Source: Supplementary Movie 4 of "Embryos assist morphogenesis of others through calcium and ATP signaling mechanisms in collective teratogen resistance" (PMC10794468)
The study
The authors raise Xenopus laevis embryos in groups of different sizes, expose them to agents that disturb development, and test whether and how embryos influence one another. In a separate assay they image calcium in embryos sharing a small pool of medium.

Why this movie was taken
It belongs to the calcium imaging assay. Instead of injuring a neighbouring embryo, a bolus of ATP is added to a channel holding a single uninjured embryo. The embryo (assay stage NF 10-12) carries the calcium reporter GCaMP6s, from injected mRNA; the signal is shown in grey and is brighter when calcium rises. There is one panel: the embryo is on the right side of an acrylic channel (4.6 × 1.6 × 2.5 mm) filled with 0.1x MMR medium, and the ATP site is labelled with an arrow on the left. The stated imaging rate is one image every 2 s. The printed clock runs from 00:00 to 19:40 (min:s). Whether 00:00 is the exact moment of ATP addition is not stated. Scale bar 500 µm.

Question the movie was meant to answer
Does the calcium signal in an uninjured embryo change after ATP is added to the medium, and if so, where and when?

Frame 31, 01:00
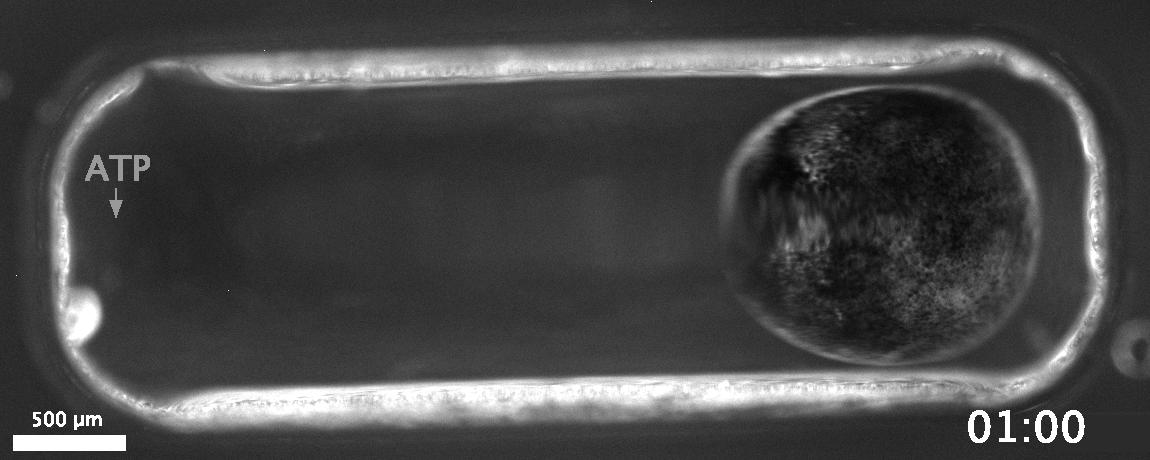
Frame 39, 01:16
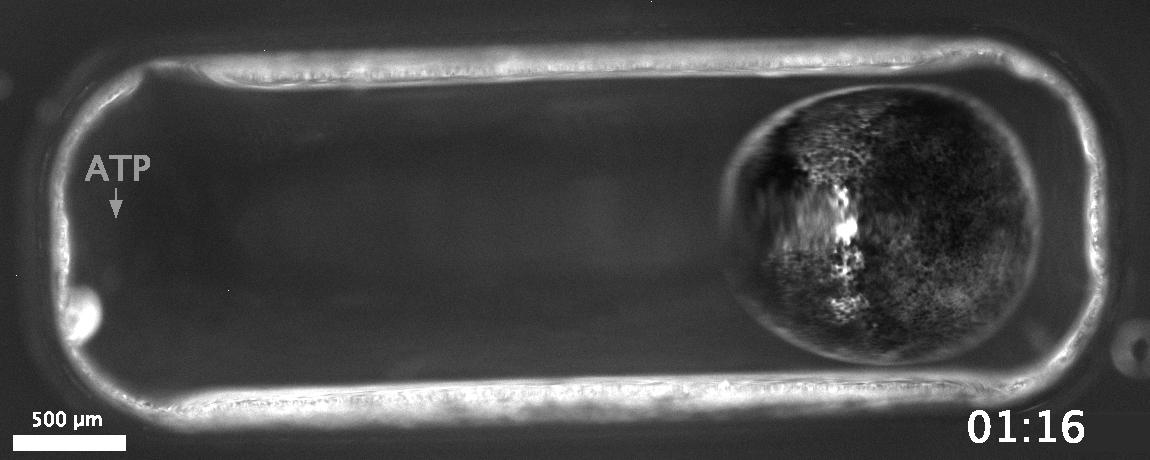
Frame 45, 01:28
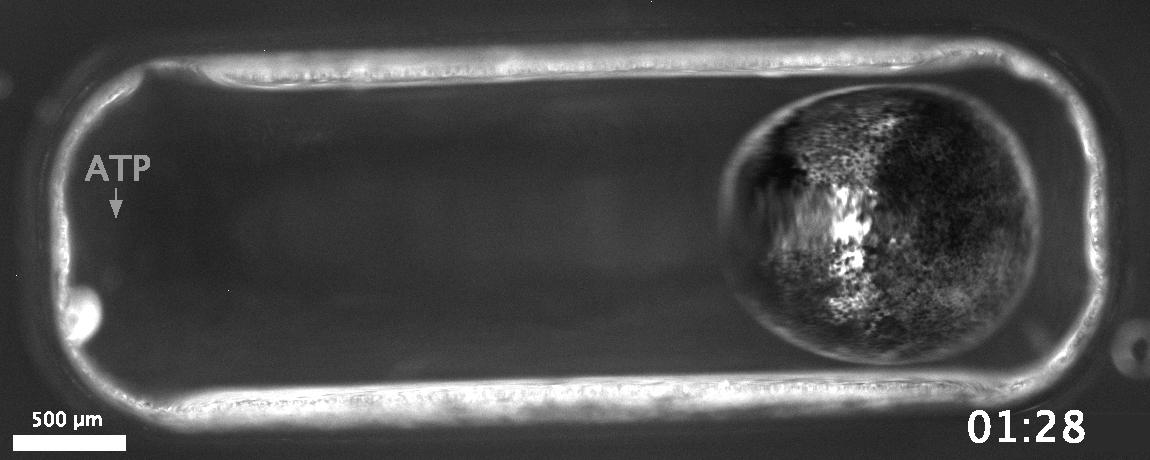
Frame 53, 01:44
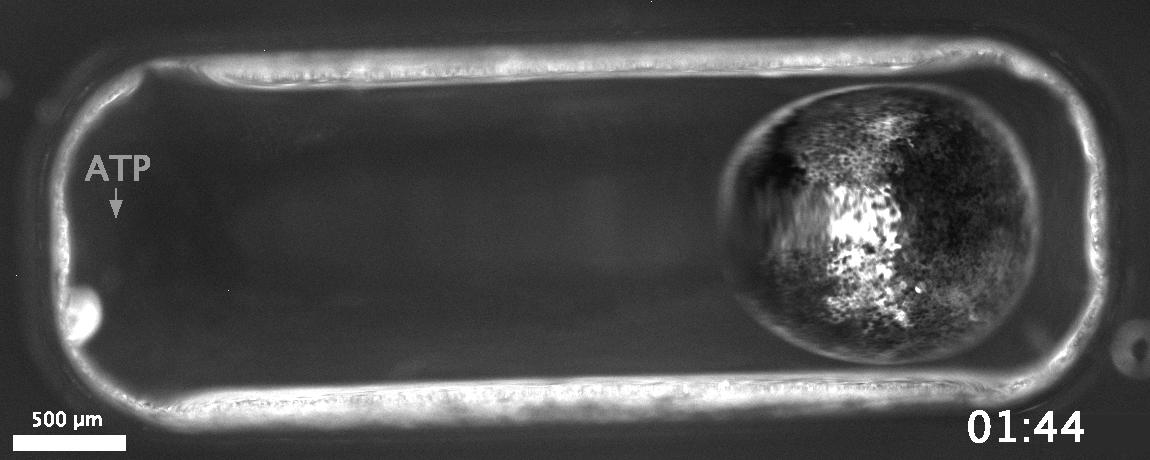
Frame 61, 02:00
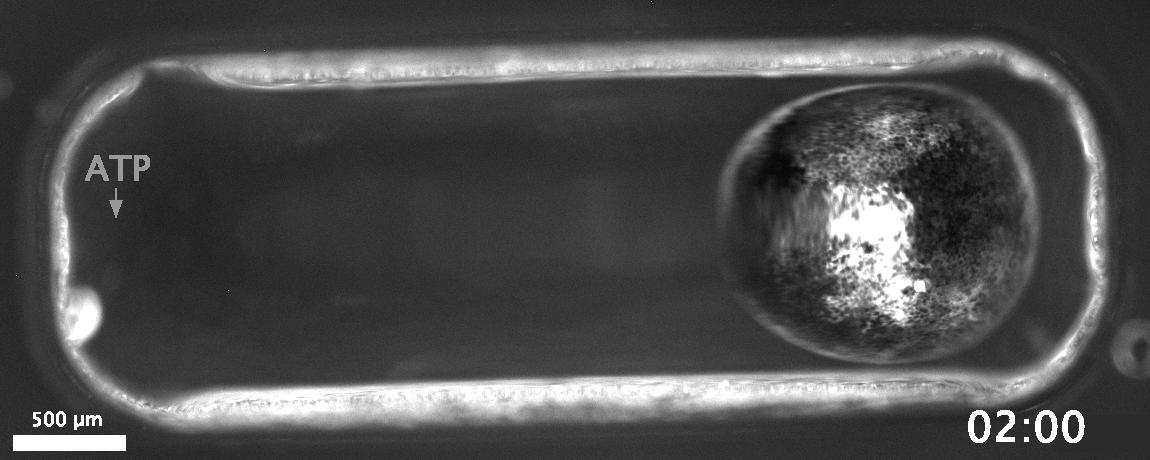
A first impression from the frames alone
The cell that flashed spontaneously before the wave may be the same cell, or an immediate neighbour, that later fires ahead of the front. The notes treat the flash (visible as a small spot at 00:32) and the isolated early responder (01:40-02:00) as unrelated. In the close-ups they lie at nearly the same height. Their offset along the channel is roughly what the tissue's slide toward the ATP (about 30-40 µm by then) would produce, leaving a residual within about one cell width. If it is one cell, it was already excitable before ATP arrived, then reached threshold first in its neighbourhood and stayed saturated for minutes. That would mean resting excitability predicts threshold: the cell may be primed (fuller stores, more receptor), stressed or mitotic, or a distinct cell type. Chance overlap is possible because only one flash and a few early responders are seen, and a reporter-rich cell would be easier to detect both times.

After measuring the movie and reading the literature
Flashing cell is not the early ATP responder
In the one case available (1 flash, 1 embryo), the cell that flashed before the ATP-evoked calcium wave is not the cell that fired early: it lies about one cell away and fires 28 s later, together with the other tissue around that early cell.

What could not be tested comes first. Whether flashing cells as a class respond earlier to ATP needs many flashes and many ATP embryos; this paper supplies one ATP movie with one usable flash. What can be tested is identity: is this flashing cell the cell that fired early? It is not (0 of 1).

Both events are real. The flash lasts from about frame 4 to 26, rises and decays smoothly, and moves with the tissue. The early responder begins at frames 46-48, reaches half-height at frame 50, about 21 s ahead of its surroundings, and fills a polygon about 52 µm wide.

Between the flash and that onset the tissue moved about 21 µm, left and up, by two agreeing methods, less than the reader assumed. After registration the flash lies 66 µm from the onset spot and 45 µm from the polygon centre, 1-2 px outside its edge. The flash site shows only a small creep shared with control sites while the responder saturates, and reaches half-height at frame 64, 28 s later. Other tissue equally far from the polygon on that side has a median of exactly 64, so the flashed cell is not early for its place. Against a wider ring it is about 6 s early.

"Immediate neighbour" survives by geometry. Evidence against pure chance: only 13% of responding pixels lie as close to one of the two strong early responders. Evidence against priming: the responder shows no calcium deflection during the flash, whereas the same measure gives 65 grey at the flash. One pair cannot decide, and no membrane marker shows true cell borders.

Other movies, all after injury rather than ATP, do not settle it. In Movie 3 the one flash site examined did not fire again, but the wave never reached it. In Movie 2, 3 of 6 early flash sites had a later event within 6 px against 22% expected (p=0.07), and sites firing before 10 min tend to fire again (11 of 14). This leans toward persistent excitability, but mixes in response-phase bursting that the authors describe. Movie 1 has no baseline.

The source paper reports spontaneous flashes and shows them and the ATP front in Fig. 8d. Its supplement has whole-embryo injury traces only. The nearest idea elsewhere is the initiator cell of the fly wing disc. The finding as proposed meets the reader's own refutation when measured to the onset spot. Nothing new is established; the cause of the flash and of the early response remain untested.

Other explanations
(1) Same cell, primed: needs a registration error of ~12 px left and 9 px down, against ~0.3 px disagreement between methods. ~2%. (2) One large cell with two subcellular hot spots: the filled polygon stops at x931, short of the flash (x933-936), and the flash site half-rises 10 frames after the polygon centre. Without a membrane marker not fully excluded. ~3%. (3) Touching neighbour that primed the responder, or clustered excitable cells: geometry allows it and nearness is uncommon (13%), but no deflection of the responder during the flash, a ~40 s silent gap, and n = 1. A signal invisible to GCaMP is untested. ~10%. (4) The flashing cell is itself early: its half-rise (64) precedes a wider ring median of 67 (IQR 65-69) by ~6 s, but equals that of matched tissue beside the early cell (64). Not supported; glare from the saturated polygon could affect both. (5) More reporter in both cells: baselines 76-80 (flash) and 71-86 (responder) do not differ much, but reporter level cannot be normalised. (6) Artefact: unlikely, because the flash rises and decays smoothly over ~22 frames and moves with the tissue.

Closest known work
PMC10794468 (source, passages opened): spontaneous flashes and the ATP response in the same assay; does not follow single cells from one to the other. Nearest paper outside it: PMC8601605 (passages opened), Drosophila wing disc 'initiator' cells with high PLC and 'standby' cells. Same: resting excitability sets which cells fire first. Differs: fly tissue, no ATP bolus. PMC12516192 (opened; searched words found only in its reference list): its abstract reports ATP-driven contraction of Xenopus epithelia through P2Y2; bears on tissue movement only. PMC5317010 and PMC11996219 (abstracts only): calcium dynamics in wing disc and amphibian epidermis. Left as new: nothing established; only one flash about one cell from one early responder.

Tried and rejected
Fixed-threshold arrival map: glare from the saturated polygon biases nearby times, so half-rise times were used. In that map the flash site led its local plane fit by 2-3 frames, within about 1 sd. First lead map: edge errors from pixels that never responded; redone in a check, where over 10% of the flash site's ring never responded, so no plane-fit lead exists. My first draft leaned on 67% of pixels lying within 15 px of any early spot; for strong early spots the figure is 13%, so the chance estimate was lowered. Search for other pre-front flashes in the main movie: the other top hits were the advancing front; a spot at (1000,274) stepped up near frame 22 and stayed up. Movie 2 repeat firing: inconclusive without drift correction at the earliest split; with it, 11 of 14 sites firing before 10 min have a later event within 6 px against 35% expected. This runs partly against my reading, but it mixes response-phase bursts, which the paper describes, with baseline flashes, and several distance and split choices were tried without correction. First Movie 3 search gave no output, replaced by a check.

